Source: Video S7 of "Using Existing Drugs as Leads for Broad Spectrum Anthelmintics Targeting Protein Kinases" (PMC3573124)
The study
The authors compare protein kinases across nematode species, match them to compounds listed in DrugBank, and test selected compounds on the free-living worm Caenorhabditis elegans and on parasitic nematodes, including Haemonchus contortus, a blood-feeding parasite.

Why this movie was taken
It belongs to the larval assay in H. contortus. About 20 first-stage (L1) larvae were placed in each microtiter well with 50 µl nematode medium and fecal slurry, so non-worm debris may be present. This well received compound 6, staurosporine, a kinase inhibitor that is not specific for one kinase, formulated in DMSO; the paper says the selected H. contortus videos were taken at 20 µM, the highest dose tested. Larval movement and form were checked by eye at 72 h after treatment, but the exact time of this recording is not stated. There is a single view with no fluorescent marker described, and no printed clock, label or scale bar. A separate video shows control larvae.

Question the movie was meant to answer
How much, and in what way, do larvae move in the presence of this compound, and is their form altered?

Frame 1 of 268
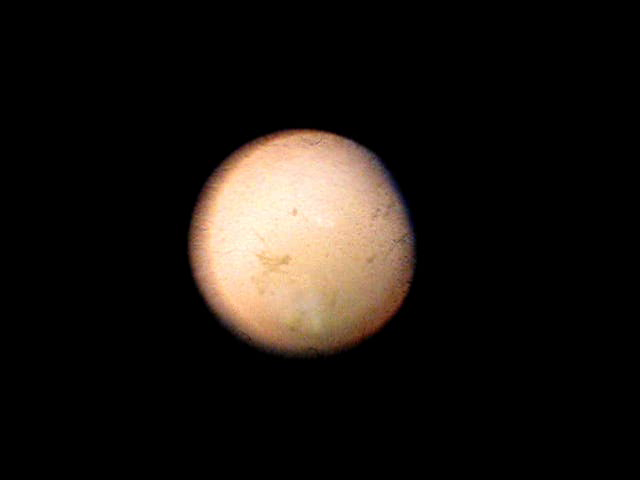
The system is a group of first-stage *Haemonchus contortus* larvae, the free-living stage that hatches in dung and feeds on microbes before developing toward infectivity. In nematodes generally, a larva swims by contracting its dorsal and ventral body-wall muscles alternately against a pressurised body cavity and elastic cuticle. Excitatory cholinergic and inhibitory GABA motor neurons coordinate the two sides, so bends travel along the body. Kinases tune transmitter release, muscle excitability and contraction, and also support growth and cell survival. Staurosporine occupies the ATP pocket of many kinases, so it could weaken movement at several of these points, or simply poison the larva; this assay reads out the combined result.

The best candidate larva is a faint pale ring beside the fecal clump, about the size of the tight coils that larvae make in the untreated well. A thin thread between the well margin and the clump could be a second. The dark hooks at the lower margin are not worms: they sit at almost the same place in the videos of other wells. No internal anatomy is resolved, so gut or cuticle damage cannot be judged, and one frame cannot separate a paralysed larva from one caught mid-bend.

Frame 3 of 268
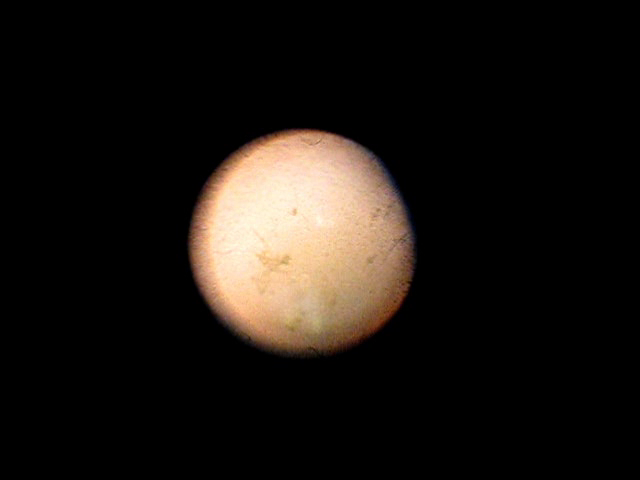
No larva has produced a movement that can be recognised over these two frame steps. The pale ring beside the fecal clump becomes clearer, but image detail improves across the whole field, so this is not a body coiling up. The thread between the clump and the well margin also sharpens in place. This does not yet point to paralysis: a body bend depends on one side's muscle shortening while the other relaxes, and two frames are probably too brief to capture a full cycle even in a healthy larva.

The curved thread at the field's edge, farthest from the clump, holds its hook, but it could be a still larva, a fibre or a mark. The long straight line with a short one crossing it sharpens without shifting, which makes a fibre or scratch more likely than a worm.

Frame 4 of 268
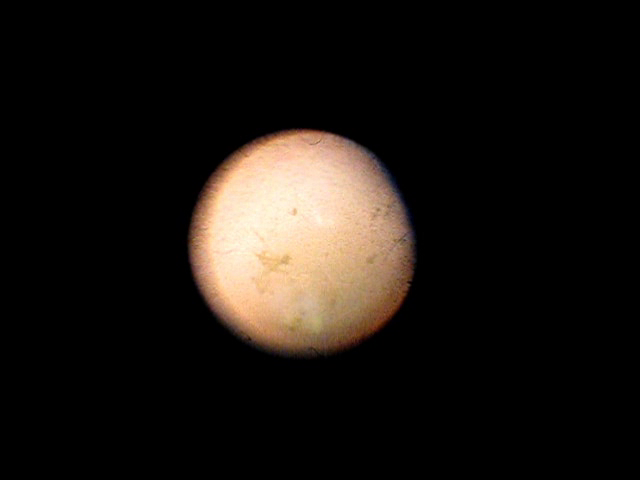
The larvae show no recognisable muscle-driven movement across this single frame step. The candidate coiled beside the fecal clump keeps its ring, and the thread running from the clump to the well margin keeps its course. If the ring is a larva, its muscles are holding a nearly closed bend with one side shorter than the other along most of the body, or its body has simply come to rest that way.

One step is still too short to tell a larva whose muscles are paralysed from one that is resting or between strokes, so this adds little evidence about staurosporine. A ring held through many more frames would mean more; a ring that opened would show that the candidate is a worm.

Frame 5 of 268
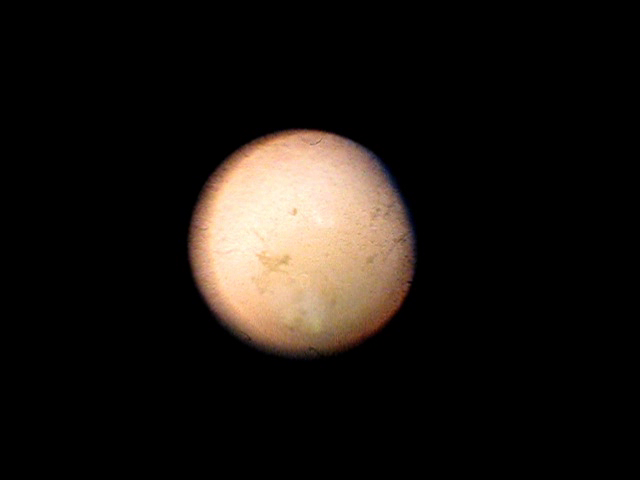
No larva makes a clear muscle-driven movement over this step. The ring beside the fecal clump stands out a little better and can now be followed nearly all the way round, but the clump and the grainy background sharpen by as much, so this is not a body tightening its coil. The thread between the clump and the margin stays put.

A ring alone is not a sign of drug damage, because larvae in the untreated well also curl into rings; there they open them again. Staurosporine could hold larvae still by disturbing motor-neuron output, by blocking contraction or by killing them, and these would look alike here. A resting larva would too, so the interval adds little beyond the absence of vigorous thrashing.

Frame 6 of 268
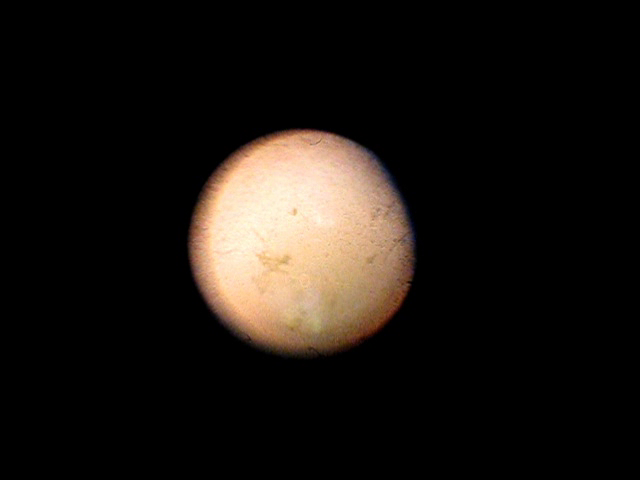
The larvae again show no muscle-driven movement that can be recognised over this step. The coiled candidate beside the fecal clump keeps its ring, with a small dark spot between ring and clump that is probably part of the same body or a piece of debris touching it. The thread toward the margin also stays put.

The specks on the far side of the well stand out more sharply, but they do not shift together, so there is no sign of fluid being stirred by a thrashing animal nearby. The candidates are holding fixed postures, as expected if staurosporine has stopped or killed them, but equally of brief rest.

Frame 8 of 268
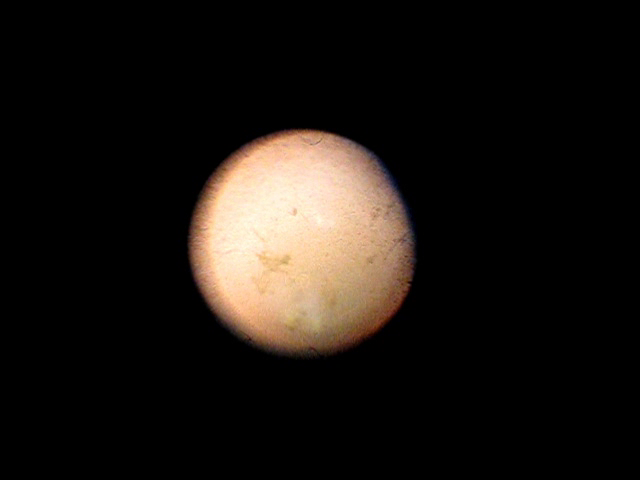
The larvae still give no muscle-driven movement that can be recognised over these two steps. The ring beside the fecal clump and the thread toward the well margin keep their outlines and places; small differences in how completely the ring is drawn are no larger than the flicker elsewhere.

If the ring is a larva, a closed coil held this way means its dorsal and ventral sides are not alternating at the moment. Staurosporine could cause this by silencing motor output, locking the muscle or killing the worm, whose stiff cuticle might then keep the posture. Rest remains possible over so short a time.

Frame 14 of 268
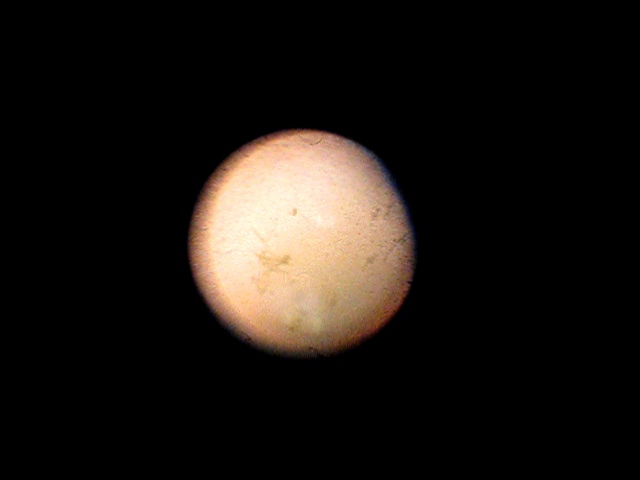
The larvae stay without recognisable muscle-driven movement through six further frames, the longest gap so far. The coil beside the fecal clump stays closed, and the thread between the clump and the margin keeps its shallow arch. The straight line on the far side looks broken, but it neither shifts nor bends, so this is lost detail and not a worm coiling.

No wave of bending passes along either candidate, and no fecal particle is visibly pushed aside. Swimming *C. elegans* usually complete a bend cycle in roughly half a second to a second, so the stillness begins to count against vigorous swimming if each frame represents a sizeable fraction of that time; the frame interval is not given. Staurosporine may be suppressing motor output or contraction, or may have killed the larvae, but slow movement and rest remain possible.

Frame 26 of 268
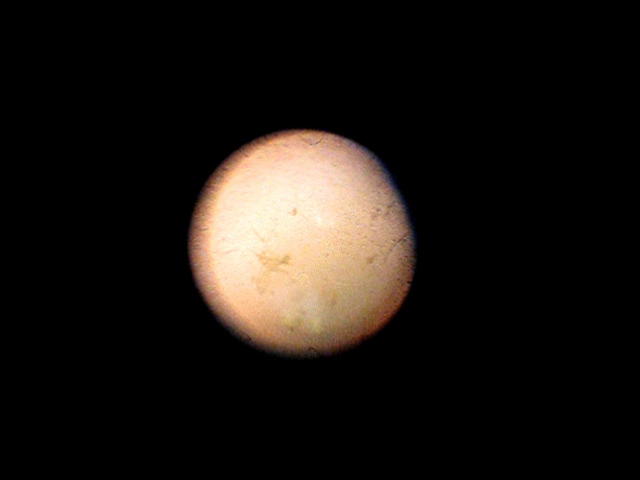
The larvae remain without recognisable movement over these twelve frames. The candidate coiled beside the fecal clump neither opens nor tightens, and the thread toward the margin holds its course. A faint pale streak beyond the ring comes and goes without travelling, so it is not a larva swimming past.

Holding a coil this long already contrasts with the untreated well, where larvae visibly change their bends within 10 to 20 frames of their own video, although neither frame interval is given. Slow or occasional movement is not excluded.

Only a few of the roughly 20 larvae can be suspected at all. The rest are probably too transparent or out of focus, or lie within the fecal clump or outside the field, so the stillness cannot yet be extended to the whole group, nor paralysis from staurosporine told from death.

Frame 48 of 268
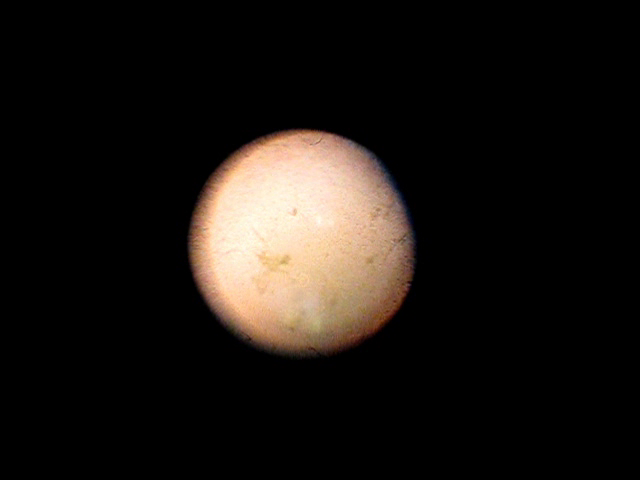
The coiled candidate beside the fecal clump stays in its ring over these 22 frames, the longest gap yet, so no swimming stroke has begun. The ring looks a little smaller and more complete by the end, with the first hint of change along its inner edge. That could be a body shifting slightly within its own coil, but the difference is close to the flicker and is not yet firm.

The thread between the clump and the margin stays where it was, and the clump's branches are not tugged. Slow drift or twitching has had more time to appear, so the near-stillness fits staurosporine suppressing motor output or contraction. A closed coil could also be a resting posture, since untreated larvae coil too, and death is not excluded.

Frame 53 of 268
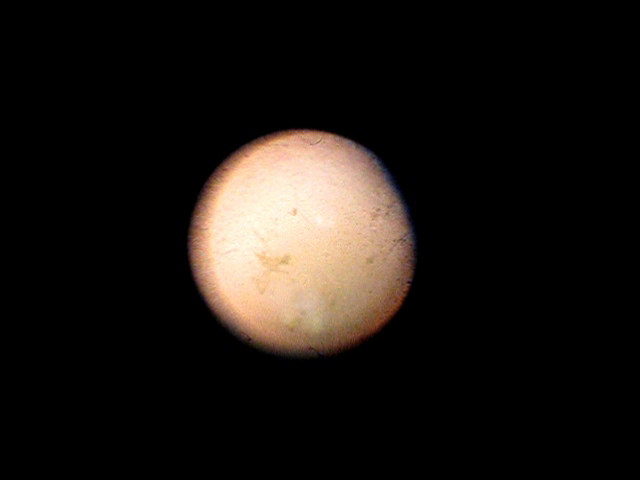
The coiled candidate probably shifts slightly within its ring over these five frames. A dark oblique bar appears across the ring and stays for several frames while the surroundings keep their detail, as would happen if one part of a thin, refractile body slid or rolled over another. The ring itself neither opens nor moves, so this is at most a twitch and not a stroke.

If it is a real movement, the larva is not fully paralysed: some body-wall muscle can still shorten, too weakly or too locally to open the coil. A brief change of contrast remains possible at this resolution. The thread toward the margin and the fecal clump's branches show no matching change.

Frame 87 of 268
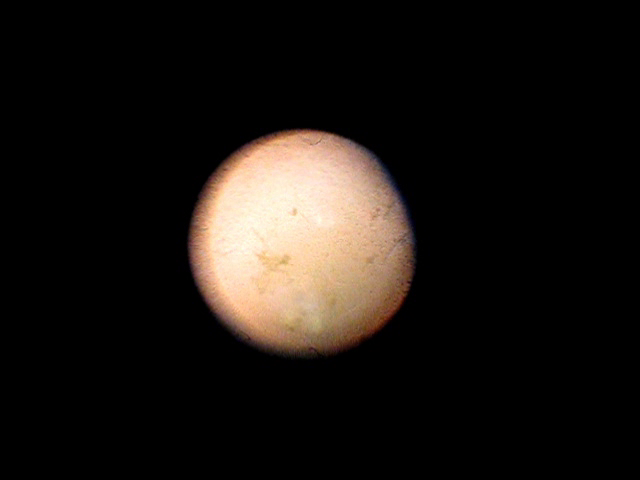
The coiled candidate begins to loosen, and this is the first larva to change posture clearly. The bar across its ring fades early in these 34 frames and the coil stays closed until about frame 70. The outline then widens and breaks up, while the dark spot between ring and fecal clump lengthens and tilts. Because spot and ring change together while the rest of the field stays fixed, this is a body unwinding near an anchored point and not a general loss of contrast.

Uncoiling means that the shortened side is relaxing, or that muscle on the opposite side is pulling. Staurosporine has therefore probably not abolished motor function in this larva. Passive recoil of an elastic body is the main alternative. The unwinding is slow: larvae in the untreated well turn a coil into an open curve in about 20 frames of their own video. The thread toward the margin shows no clear displacement.

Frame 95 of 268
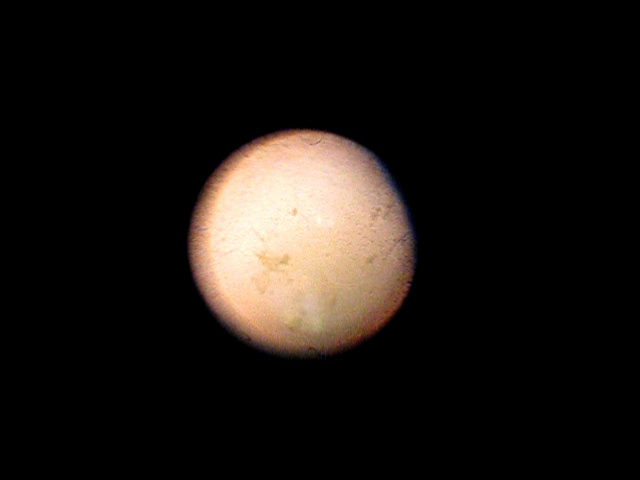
The larva beside the fecal clump continues to loosen its coil over these eight frames. The compact ring has given way to a wider, broken outline, and a faint outer arc now lies beyond the old ring, so part of the body has swung outward. The dark spot next to the clump stays as the fixed end of the movement and changes in shape.

This supports the reading of a living, weakly moving animal over inert debris, because debris would not unwind around one point while neighbouring particles stay still. Elastic recoil after a muscle lets go would look similar over so few frames. No bend travels along the body, so this is a change of posture and not swimming.

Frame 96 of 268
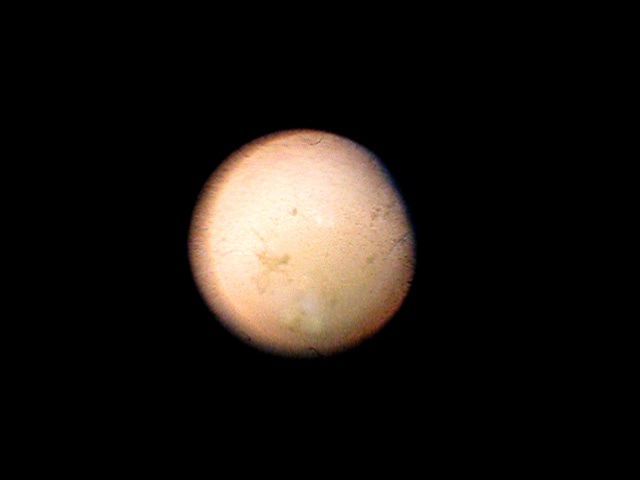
The larvae make no recognisable new movement over this single frame step. The larva beside the fecal clump keeps its loosened, wide outline, and the slow unwinding seen before is too gradual to register in one frame. The thread toward the margin stays in place, and the branches of the clump sharpen without being tugged.

A movement that needs tens of frames to show is itself informative. A larva swimming like those in the untreated well would bend visibly over that time. Staurosporine could slow it by reducing excitatory drive, relaxation or contraction, and one step cannot separate these.

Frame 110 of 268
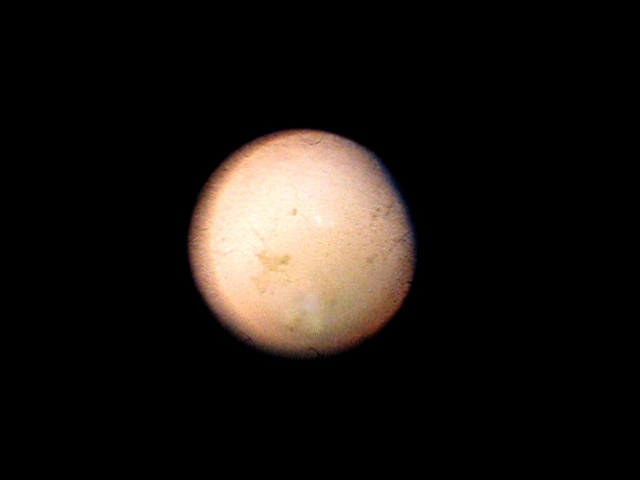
The larva beside the fecal clump opens its coil over these fourteen frames. By the end, its free part lies as a shallow arch pointing away from the clump, and a thin line now joins the dark anchor spot to the clump. The body, or material it pulls on, is therefore drawn out between the two. The remains of the ring are still visible under the arch.

Turning a ring into an arch means that the strong one-sided shortening has gone along much of the visible body, by relaxation, by opposing contraction or by both. The clump-side end stays held, either entangled in fecal material or sticking to it, which would limit how far the larva can travel whatever its muscles do. The second candidate, the thread between clump and margin, shows no clear displacement. So at least one larva is moving in staurosporine, slowly and in place.

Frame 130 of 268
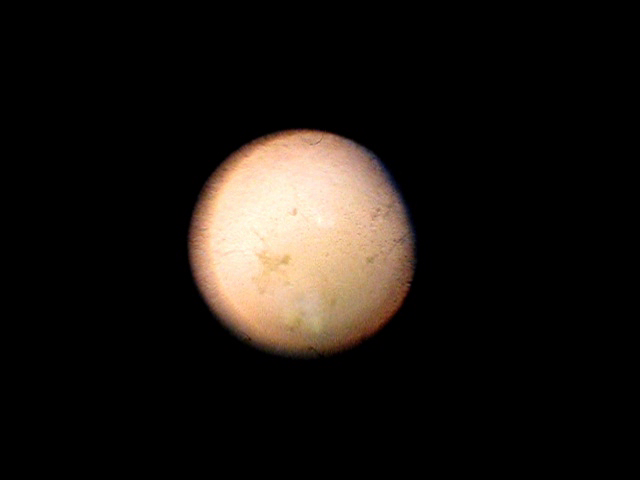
The larva beside the fecal clump finishes straightening and then starts a new bend. Near frame 120 its free part lies almost straight, and by frame 130 it has swung by more than 25 degrees in all from its direction at the start of the interval, turning toward the clump about its anchored end. Close to the anchor the body is now sharply curved while the free part stays straight, so the bending is local.

A reversal from uncoiling to bending is hard to explain by elastic recoil alone, which strengthens the case for working body-wall muscle. The thread between the clump and the margin darkens along its middle, as a translucent body does when it rolls or changes height, so a second larva may be moving too.

Staurosporine has therefore not stopped all motor output here. In *C. elegans*, protein kinase C supports neuropeptide secretion and cholinergic signalling at the neuromuscular junction (PMC7255862), so partial loss of that drive is one plausible cause of weak movement; general toxicity is another.

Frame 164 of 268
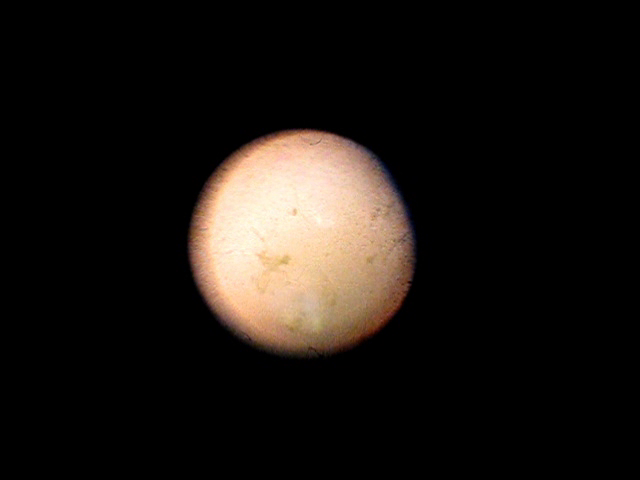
The larva beside the fecal clump keeps swinging its free end toward the clump and then stops. The straight part turns by about another 40 degrees, most of it by frame 150, and holds from about frame 157. Between the anchor and the straight part the body makes a tight hook, so the larva now forms a narrow V with its clump-side portion.

One deep bend that builds over some 35 frames and is then held is not swimming, in which the bend would pass along the body and be replaced by its opposite. The muscle can still contract, but the alternation of the two sides is missing or very slow. Staurosporine could weaken the motor rhythm or the relaxation that follows contraction; being caught in the clump could also hold the body in one posture. The middle of the thread toward the margin returns to its fainter look, so the change there was temporary.

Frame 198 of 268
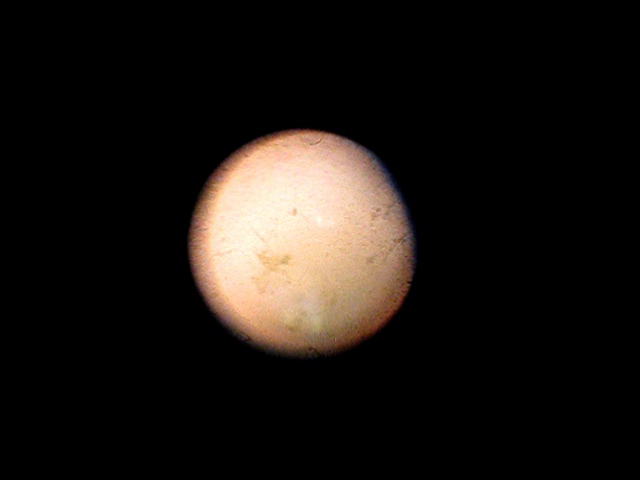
The probable second larva now moves: between about frames 170 and 190, the outer end of the thread near the well margin changes course, leaving its old line and bending away along a new one. The change lasts through the rest of the interval and the margin beside it stays fixed, so a slender body has shifted its end. The shift is small compared with the length of the thread, and no bend runs along it.

The larva on the other side of the clump holds its V, its free part turning back by only a few degrees. The two movements come at different times. They could be separate animals, which is more likely because together they would be much longer than the larvae in the untreated well, but the clump hides how they end.

Staurosporine has thus left some motor ability, expressed as slow, isolated postural shifts. Whether form is altered stays open: without resolved anatomy or a scale, stage and condition cannot be judged.

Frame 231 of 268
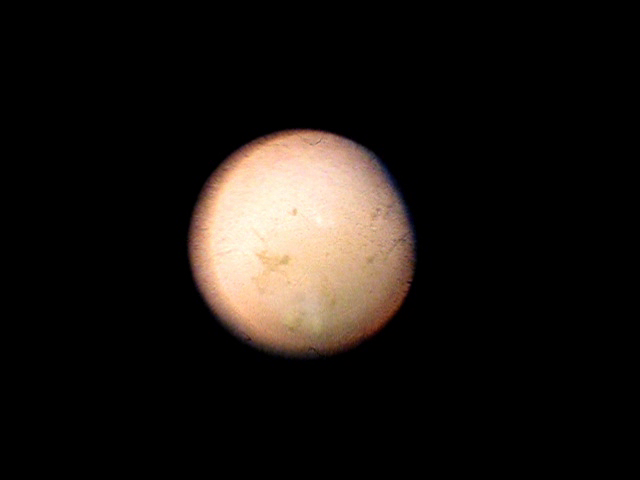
The larva beside the fecal clump makes only a very small shift over these 33 frames. Its free part opens the V by roughly five degrees and then starts to return, while the hook near its anchor stays bent. The probable second larva keeps the new course of its outer end, so that earlier shift was lasting and not flicker.

In nematodes, internal pressure and the elastic cuticle tend to straighten a body whose muscles relax. A hook held this long therefore suggests sustained tone on one side, support from the clump, or both. The small opening and return fits weak muscle activity better than a rigid dead body. Staurosporine could leave such slow tonic bending by suppressing the rhythm that normally alternates the two sides, but entanglement could contribute.

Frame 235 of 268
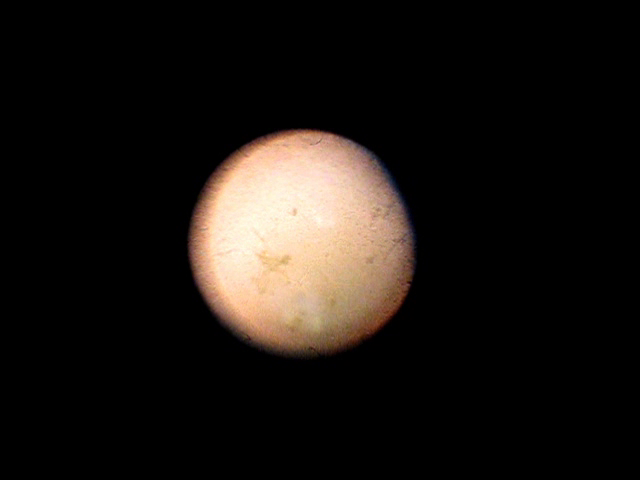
The larvae make no recognisable movement over these four frames. The larva beside the fecal clump keeps its V, and the probable second larva keeps the course of its shifted outer end.

So short an interval adds little, because the movements seen so far took tens of frames. The stillness here is a pause between slow shifts and does not show death; a larva that moved earlier cannot be called paralysed from four quiet frames.

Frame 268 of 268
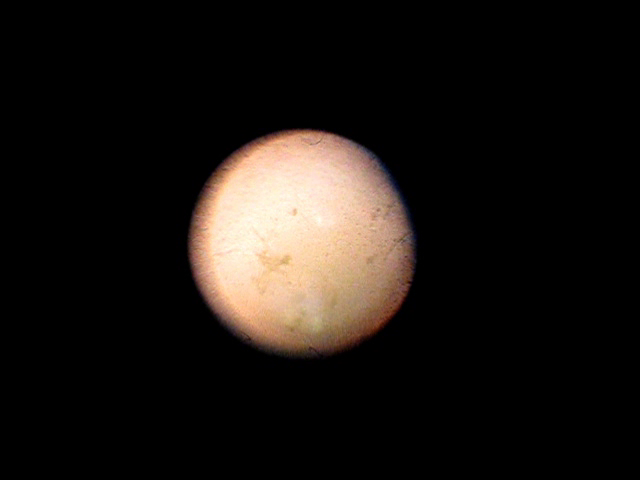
The larva beside the fecal clump is still moving slightly at the end: its free part swings by about ten degrees further toward the clump over these last 33 frames, reversing the small opening seen earlier. The probable second larva keeps its shifted posture.

Over the whole recording, the first larva opened its coil, straightened, bent the other way and then made only small adjustments. It never passed a bend along its body and never left its place. That is strong suppression of swimming without full paralysis, and it fits staurosporine weakening motor output, muscle alternation or general health in a larva that is probably alive. Being caught in the clump may also restrain it. Most of the roughly 20 larvae were never identified and no anatomy was resolved, so whether form is altered remains unanswered; a touch test, freeing the larvae from the slurry and a later viability check would be needed.

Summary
First-stage *H. contortus* larvae normally move when motor neurons alternate contraction of the dorsal and ventral body-wall muscles, which bend a pressurised, elastic body. Staurosporine blocks many kinases, so it could reduce transmitter release, muscle excitability, contraction or survival. One translucent larva beside the fecal clump moves slowly in place. It lies coiled in a ring until about frame 70, loosens through frame 96 and lies as a shallow arch at frame 110. It is nearly straight at about frame 120, then swings its free end about 60 degrees toward the clump by about frame 157, with a sharp hook near its anchored end. After that it shifts by only about ten degrees one way and back. A thread between the clump and the well margin is probably a second larva: its middle changes contrast around frames 120 to 145, and its outer end shifts lastingly between about frames 170 and 190. No bend travels along either body. The dark hooks at the lower margin sit at nearly the same place in the videos of other wells and are not worms. The movie has no clock.

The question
The movie shows strongly reduced but not abolished movement, and leaves form unanswered. In the untreated well, about ten larvae coil, open and bend repeatedly within tens of frames, and far more of the field changes over an equal number of frames. Here one larva makes a single slow uncoiling and one held bend in 268 frames, and a probable second makes a small shift. Frame intervals are not given, so speeds cannot be compared in absolute units. The reduction fits staurosporine, but entanglement in the clump, fewer larvae in view and poor contrast may contribute. Most of the roughly 20 larvae were not identified. Coiling alone is no deformity, since untreated larvae coil too, and no frame resolves pharynx, gut or cuticle.

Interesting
First, the larva beside the clump can uncoil and then bend again, yet does not alternate. This could mean that muscle still contracts while the rhythm of the motor circuit is weakened; in *C. elegans*, loss of GABA signalling slows swimming (PMC7986531). Elastic recoil could explain the opening but hardly the later bend and its small reversals. Confidence is moderate that the movement is active, low for the mechanism. Muscle calcium imaging and recordings at several doses would test it.

Second, the larva pivots about an end held at the clump, and a line appears between anchor and clump as it opens (frames 96 to 120). It may be stuck, so part of the immobility could be mechanical. Confidence is low. Repeating the assay without slurry, or freeing the larva, would tell.

Third, the larva stayed coiled for about 70 frames before opening. Another kinase inhibitor, AG-1295, gave coiled third-stage larvae of this species with partly reduced motility (PMC5499055), so long coiling might be a shared effect of blocking kinases. One animal cannot show this, and rest is possible: *C. elegans* in liquid also alternates swimming with quiet bouts (PMC2834598). Confidence is very low. Counting coil durations across many larvae, beside DMSO controls, would test it.

